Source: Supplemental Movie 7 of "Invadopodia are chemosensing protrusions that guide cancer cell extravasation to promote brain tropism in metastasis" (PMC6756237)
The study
The authors inject human breast cancer cells into a vein of the chick embryo chorioallantoic membrane (CAM), film them live by confocal microscopy, and test what the kinase PAK1 and the ligands EGF and GABA do in invadopodia and extravasation.

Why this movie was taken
The text does not cite this movie and its caption is only its number. It follows the movie cited for EGFR-GFP, so it may show an MDA-MB-231 cell transiently expressing EGFR-GFP in the CAM, but this is unsure, as is whether it is a control or a treated cell. Green may be the GFP fusion; what magenta marks is not stated; red may be lectin on vessel walls, used elsewhere in the paper. Single panel. The meaning of the drawn white curve is not stated. The printed clock runs from 00:00 to 12:00 over 37 frames, about 1/36 of the total per frame; its unit (min:s or h:min) is not given. Scale bar length not stated.

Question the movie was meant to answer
How do the shape, protrusions and position of the cell change over time, and where is the green signal within it?

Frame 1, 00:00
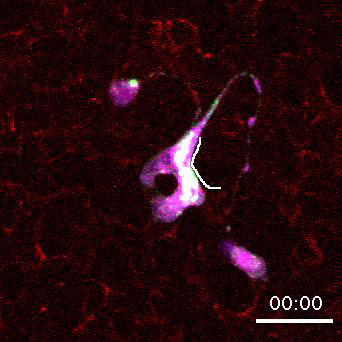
The movie probably shows an MDA-MB-231 breast cancer cell that has lodged in the capillary bed of the chick CAM after injection into a vein. The CAM plexus is a thin sheet of capillaries threaded between tissue posts, so arrested cells must deform to fit. In this model, cancer cells push invadopodia, actin-rich protrusions that carry proteases, through the endothelium before they leave the vessel. EGFR lets a cell sense EGF, so the movie may test where the receptor sits as the cell reshapes, though the fusion and treatment are unconfirmed.

At the start the main cell is already strongly deformed: two lobes curl around a round unlabelled gap, perhaps a tissue post or an unlabelled cell. Its opposite end tapers into a long process that bends back as a beaded thread toward a separate elongated body. A fainter strand runs toward a rounded body. These could be cell fragments drawn out by flow, or neighbouring cells; one frame cannot decide.

The putative GFP signal is strongest in the cell's core, where overlap and saturation hide whether it is membrane or cytoplasmic. It also forms a compact spot on the rounded body, facing the strand. The drawn curve follows the cell's concave flank and may mark a vessel wall. Whether the cell is inside or outside a vessel is not yet clear.

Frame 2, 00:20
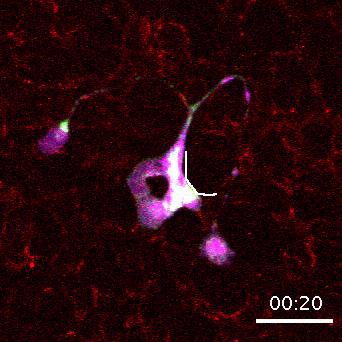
The main cell is wrapping around the obstacle in its path. Its two lobes, open at 00:00, now meet on the far side and enclose the gap, while the cell also curves around a second dark gap beside its lower spur. This strengthens the tissue-post reading, with the cell spreading through channels on both sides; the lobes may only touch or overlap, not fuse. In the CAM, capillaries are known to encircle unperfused tissue islands (PMC8669669).

The rounded body has moved well away from the main cell, much farther than any overall drift, and a thin, partly broken strand now traces a curved route back to a fork on the cell's long process. This favours a tethered fragment, though a separate cell with a retraction fibre remains possible. Its GFP spot stays at the strand's attachment, its trailing end, perhaps as folded or gathered membrane. Flow or crawling could drive it.

The other body has shortened, rounded and pulled back to where its near end lay, as relaxing stretch or tension in its thread could produce. The drawn curve lies on the border between the cell and a dark, lectin-poor island that the beaded thread skirts on its far side. It could therefore mark the wall around a tissue post as well as the cell's edge.

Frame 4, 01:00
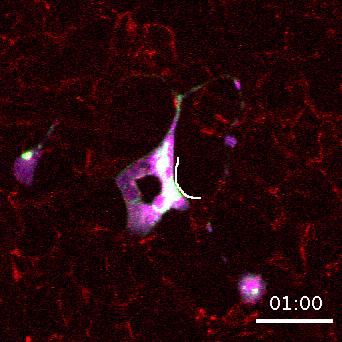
The second body has reversed and is now moving outward along its channel, trailing a thread that leads back to the fork on the main cell's long process, while the cell's main mass stays anchored around the gap. Its pull-back at 00:20 was therefore a brief reversal, as recoil, fluctuating flow or crawling could produce. The first body runs farther out until about 00:40, then stops once overall drift is set aside, perhaps because its tether is taut or its channel narrows.

The second body has rounded up, and its route now shows as a beaded thread looping over from the fork. The thread thins while its beads appear farther along it toward the body, and one becomes round. This resembles pearling, known in stretched membrane tubes, with cytoplasm draining into beads. Flow pulling on fragments squeezed out of the cell could explain both tethers; cancer cells shed nucleus-free fragments at capillary-like forks in microfluidic devices (PMC12376581). Crawling remains possible.

The first body keeps its putative GFP spot at its trailing attachment. The second gains a compact spot away from its thread, perhaps an endosome or gathered membrane. In the main cell, GFP stays concentrated in the core, with a thin rim along the marked flank, as membrane EGFR might appear, though saturation limits this reading.

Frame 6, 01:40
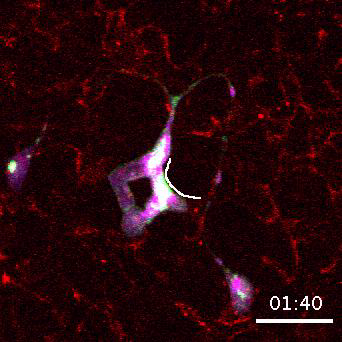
The two satellite bodies have almost stopped pulling away: once the drift they share with the main cell is set aside, neither has gone much farther. The thread to the second body is still active. Two of its beads glide steadily along the curved path toward that body, while the bead nearest the fork barely moves. Their travel supports pearling with cytoplasm moving outward, pushed by flow or drawn by tension. The receiving body changes from round to a teardrop tapering into the thread, as tension or an arriving bead could produce.

In the first body, the putative GFP spot shifts from the thread's attachment to the side, so I correct my view of it as membrane gathered there; a mobile internal cluster, perhaps endosomal, fits better, though the body may have rotated.

The main cell remains wrapped around the gap, but its far arm and lower lobe have narrowed, probably as cytoplasm withdraws. In the unsaturated far arm, putative GFP is stronger at the edge than inside, while the magenta marker fills the interior, as expected of a membrane protein. A thin GFP seam lies where the two lobes meet, so they probably abut without fusing. GFP also fills a triangular node at the fork, perhaps membrane spread across a capillary junction, and rims the marked flank.

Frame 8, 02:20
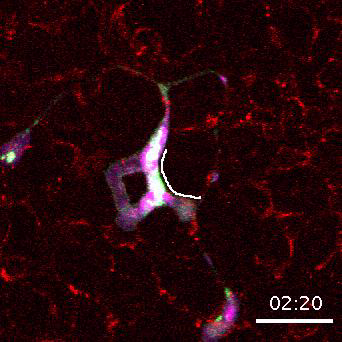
The main cell is extending its lower spur around the second dark gap, toward the channel that carries the thread to the second body. The spur lengthens step by step, broadens at its tip and reaches a putative lectin-marked segment, while the cell stays looped around the first gap. The far lobe looks slightly slimmer, so cytoplasm may be shifting into the new branch. Putative GFP is weak in the spur but still rims the marked flank, showing no obvious enrichment at the advancing tip.

The second body has resumed its outward travel and bends into a curved, two-part shape, probably as it rounds a corner in its channel. GFP gathers at its trailing neck. The nearest bead stretches and is left behind, and the others barely advance, so my earlier picture of cytoplasm draining steadily outward now looks weak; pulling by the body fits better. The arch beside the fork straightens, as tension would cause. The first body partly leaves view.

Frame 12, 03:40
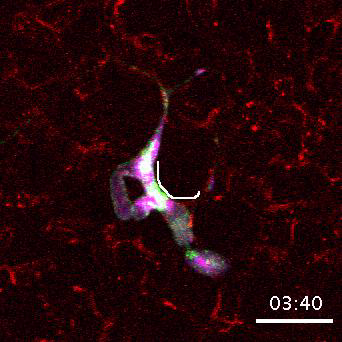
The second body has reversed course and is returning along its channel toward the main cell, whose spur grows to meet it. Most of the approach falls between 02:40 and 03:00; after a brief separation at 03:20, the body touches or overlaps the spur's tip at 03:40. Steady outward flow cannot explain this return; tether recoil, changed flow or active crawling could. The putative GFP cluster, formerly at its trailing neck, now sits at the contact. Whether it marks adhesion, gathered membrane or vesicles is unclear, and nothing shows fusion.

The spur lengthens mainly until 03:00, then holds, with putative lectin along its flank, consistent with a capillary route. The loop opens at 03:00 as the far arm separates from the lower lobe, and they meet again by 03:20. This supports reversible contact, not fusion, and repeated probing around a post.

The bead nearest the fork slides back toward it, as if that tether had slackened or broken. The first body continues outward, leaving only its thread in view.

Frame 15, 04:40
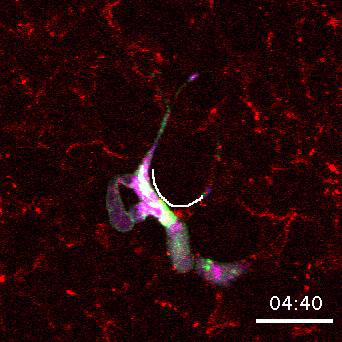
The main cell is shifting its mass into the spur. Relative to the loop, the bright core and spur tip both advance while the broad base of the long process draws out into a thin tail. This looks like front-to-rear polarity, probably with actomyosin moving cytoplasm forward, although flow could help. Putative GFP follows the core and the marked flank into the spur's base, while the tip stays dim. In the far arm it clearly outlines the edge while magenta fills the inside, so this part of the GFP signal behaves like a membrane protein.

The second body behaves as if it is testing a capillary junction. At 04:00 it sends a narrow extension away from the spur; by 04:20 that has gone and the body lies across the spur tip. By 04:40 it has shifted off the tip and stretched the other way around a dark gap, toward a putative lectin-marked segment. Active probing or shifting flow could explain this. A narrow, dim neck of signal still spans the gap to the spur, so contact or blur remains possible and this frame cannot settle fusion. Its GFP spots still face the spur.

The curve now extends along a cell-free stretch toward a stranded bead, still on the margin of the same lectin-poor island. It therefore probably outlines a tissue post, and so a vessel wall, not the cell's edge.

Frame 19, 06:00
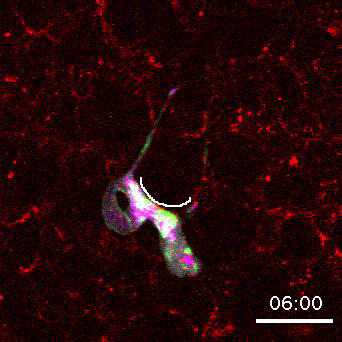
The second body keeps meeting and leaving the spur. It rounds up against the tip at 05:00, is cleanly detached at 05:20, returns at 05:40 and by 06:00 lies over or beside the spur's end. Its GFP spots and magenta-marked core stay distinct, so overlap or close apposition fits better than fusion; this view cannot exclude fusion after the return. Oscillating flow, a residual link or active motility could drive the repeated returns.

The spur also reverses: it shortens to a rounded stub by 05:20, then re-extends, partly hidden by the body at 06:00. Meanwhile the far arm and lower lobe broaden and close into a ring around a smaller gap. A straight putative GFP seam, well above the signal inside either lobe, runs between them at 05:20, so their membranes probably press together without fusing. My earlier picture of steady mass transfer into the spur was too simple; cytoplasm probably redistributes between branches.

The tail now narrows right up to the loop and its distal bead moves closer, suggesting continued rear retraction. Putative GFP is concentrated in the core where it bends into the spur, beside a thin putative lectin line, consistent with close contact with the vessel wall. Crossing that wall is not shown.

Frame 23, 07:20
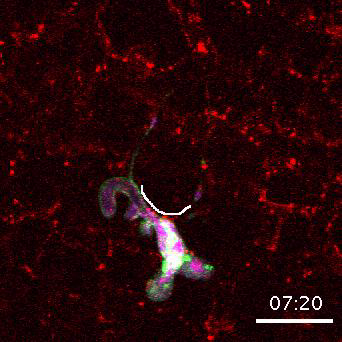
The main cell now commits its body to the spur side, so the forward mass transfer I had downgraded does proceed overall. Its bright core slides past the marked margin to a capillary-like fork, leaving a narrow, dim neck. Actomyosin contraction behind the core could drive this, perhaps helped by flow.

Behind it, the ring opens at 06:20 as the far arm swings out a round-tipped extension, which is withdrawn by 07:00, leaving a hook. This again argues against fusion of the lobes and suggests failed probing. The tail fades while its bead keeps drawing closer, supporting rear retraction.

At the front, the spur first leans toward the second body at 06:40, then by 07:00 a bulbous lobe occupies the opposite branch. The second body stays in the other branch, its magenta-marked core distinct. Its putative GFP spots lie both at the contact and at its outer end, so they do not simply mark adhesion. Putative GFP also edges the main cell's core at the fork; exit from the vessel is not shown.

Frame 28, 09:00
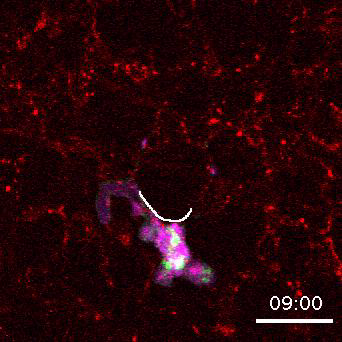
The main cell has stalled at the fork, and its forward commitment has become local reshaping. Its core holds its place just past the marked margin and ends shorter and broader, while the bulbous lobe in the opposite branch shrinks to a stub by 08:20. Small rounded buds along the narrow neck stay or swell beside the core. Confinement at the junction or contractile withdrawal could explain this. The far hook persists, so rear retraction remains incomplete.

The second body moves outward by 07:40 but stays joined to the core by a dim, broad bridge until 08:20, then rounds up close by at 08:40 and partly re-extends. The bridge could be the cell's own spur touching the body, or a shared cytoplasmic link; their earlier separations show only that they were distinct then. The bead on its old tether slides back along the channel, away from the core, then stops by about 08:20, as a recoiling thread might.

Putative GFP falls to about half at 08:00, in bright and dim regions alike, while the magenta signal keeps its brightness and sharpness. This points to changed acquisition of that channel, not focus or receptor loss. The dimming relieves saturation, so the compact core patches now visible, perhaps endosomal, may not be new. Spots persist in the second body. No exit is shown.

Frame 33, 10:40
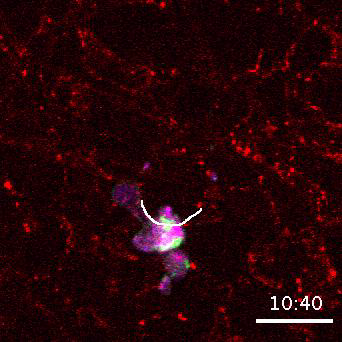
The main cell now appears to push across the margin that the authors traced, the first sign in this movie consistent with extravasation. A small magenta-marked tip crosses by 09:20, stays at the same site, and widens by 10:40 into a blunt protrusion with about eight times the initial area beyond the margin. In this model, an invadopodium first breaches the endothelium and the cell body then squeezes through. The curve has kept to the edge of the same lectin-poor island while the cell slid past, so it probably marks a vessel wall and the protrusion enters the tissue post; overlap in depth could still mimic crossing.

The rest of the cell gathers behind this site. The far hook collapses into a rounded knob by 10:00, still joined by a faint neck, and the core shortens against the margin, probably by actomyosin contraction. Beside it, the neck buds have swollen into a broad lobe that sends out a short finger at 10:00 and loses it by 10:20. By then the core has pulled back from the fork, leaving the second body and a small stub beyond it, so the spur looks like an abandoned route.

Putative GFP is almost absent from the first tip. By 10:40 it has entered the protrusion's base and also lies at the core's opposite edge; the tip stays mostly magenta, so receptor enrichment there is not evident.

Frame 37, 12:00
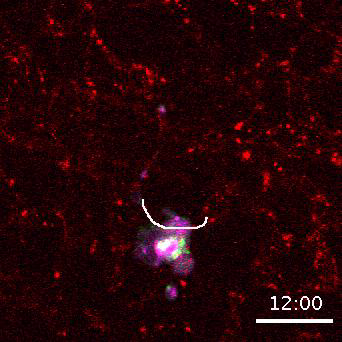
The main cell keeps its foothold across the traced margin but has not passed its body through. The protrusion stays near the same site but fluctuates: its area beyond the margin halves between 10:40 and 11:20, then largely recovers by 12:00 as a broader, dimmer form, while the bright core settles slightly back. Extravasation is therefore at most partial, and depth overlap still cannot be excluded.

The rear clears quickly: the knob loses most of its signal between 10:40 and 11:00, leaving a faint remnant, probably because its cytoplasm drained through the neck into the cell. A second, dim lobe appears beyond the margin on the knob's side at that moment. The old tether's bead travels back over the arch toward the tail's bead, with a broken faint line between them, as a recoiling thread might.

The second body slides up against the core and, from 11:40, its magenta-rich centre is no longer separate. Its dim rounded lobe persists to 12:00, and its putative GFP spot is last seen at 11:40 beside the core, whose flank carries GFP at 12:00. Overlap with the core explains this most simply; cytoplasmic exchange is possible but not shown. Its small stub has separated by 11:40 as a rounded fragment outlined by GFP, with one bright spot. GFP remains weak in the protrusion.

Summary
A cancer cell arrested in the CAM must deform to fit the capillaries before it can breach the endothelium. This cell, probably MDA-MB-231, probably did so by redistributing cytoplasm among competing branches, through its own contractility, blood flow or both. From 00:00 to 01:40 it wrapped around a gap, probably a tissue post, while two satellite bodies trailed threads leading back to its long process. From 02:20 to 04:40 it extended a spur as its rear thinned. One satellite left view; the other reversed and met the spur repeatedly, separating cleanly at 03:20 and 05:20. By 07:20 the core had reached a fork, where it stalled. From 09:20 a protrusion appeared beyond the traced margin, and the hook behind collapsed by 11:00. By 12:00 the cell was compact, the second satellite lay as a dim lobe against it, and the cell body remained behind the margin. The curve stays on the edge of one lectin-poor island throughout, so it probably marks a vessel wall and the protrusion suggests attempted or partial extravasation.

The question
Largely answered for shape, protrusions and position: a ring around a gap (01:40), a spur with a thinning tail (04:40), a forked front with a rear hook (07:20), then a compact body with a short protrusion beyond the margin (12:00). The protrusion grew about eightfold in area by 10:40, halved by 11:20 and largely recovered. The putative GFP was strongest in the core, lined the marked flank and formed spots in the satellites. It outlined the unsaturated far arm and drew a seam where the lobes met (05:20), while magenta filled the interior; this fits a membrane protein such as EGFR. In the core, saturation and overlap prevent separating membrane from internal signal. GFP was weak at the spur tip and in most of the late protrusion. Its fall to about half at 08:00 is probably an acquisition change, since magenta did not fall. The movie cannot establish the fusion's identity, the treatment or true wall crossing.

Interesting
1. The lobes close into a ring and reopen, with a GFP seam between them (05:20). The cell appears to press its own membranes together around a post without fusing, so it can withdraw an arm later. Confidence is moderate. A membrane dye with three-dimensional imaging would test this. Whether the second satellite, overlapping the core by 12:00, returns cytoplasm is unknown; photoconverting it would show exchange.

2. The spur is abandoned, and the late protrusion arises elsewhere, at the margin beside the core, then fluctuates. Exit may depend on a permissive wall site rather than the leading branch. Confidence is moderate for the switch, low for its cause. Labelling cortactin and endothelial junctions, with PAK1 perturbed, would test this.

3. Putative lectin becomes modestly more punctate with time, while its mean brightness holds, which argues against simple bleaching. Endothelial cells may internalise it, weakening it as a late wall marker; focus change could contribute. Confidence is moderate for the pattern, low for the cause. Fresh lectin given late, alongside an endosome marker, would test this.

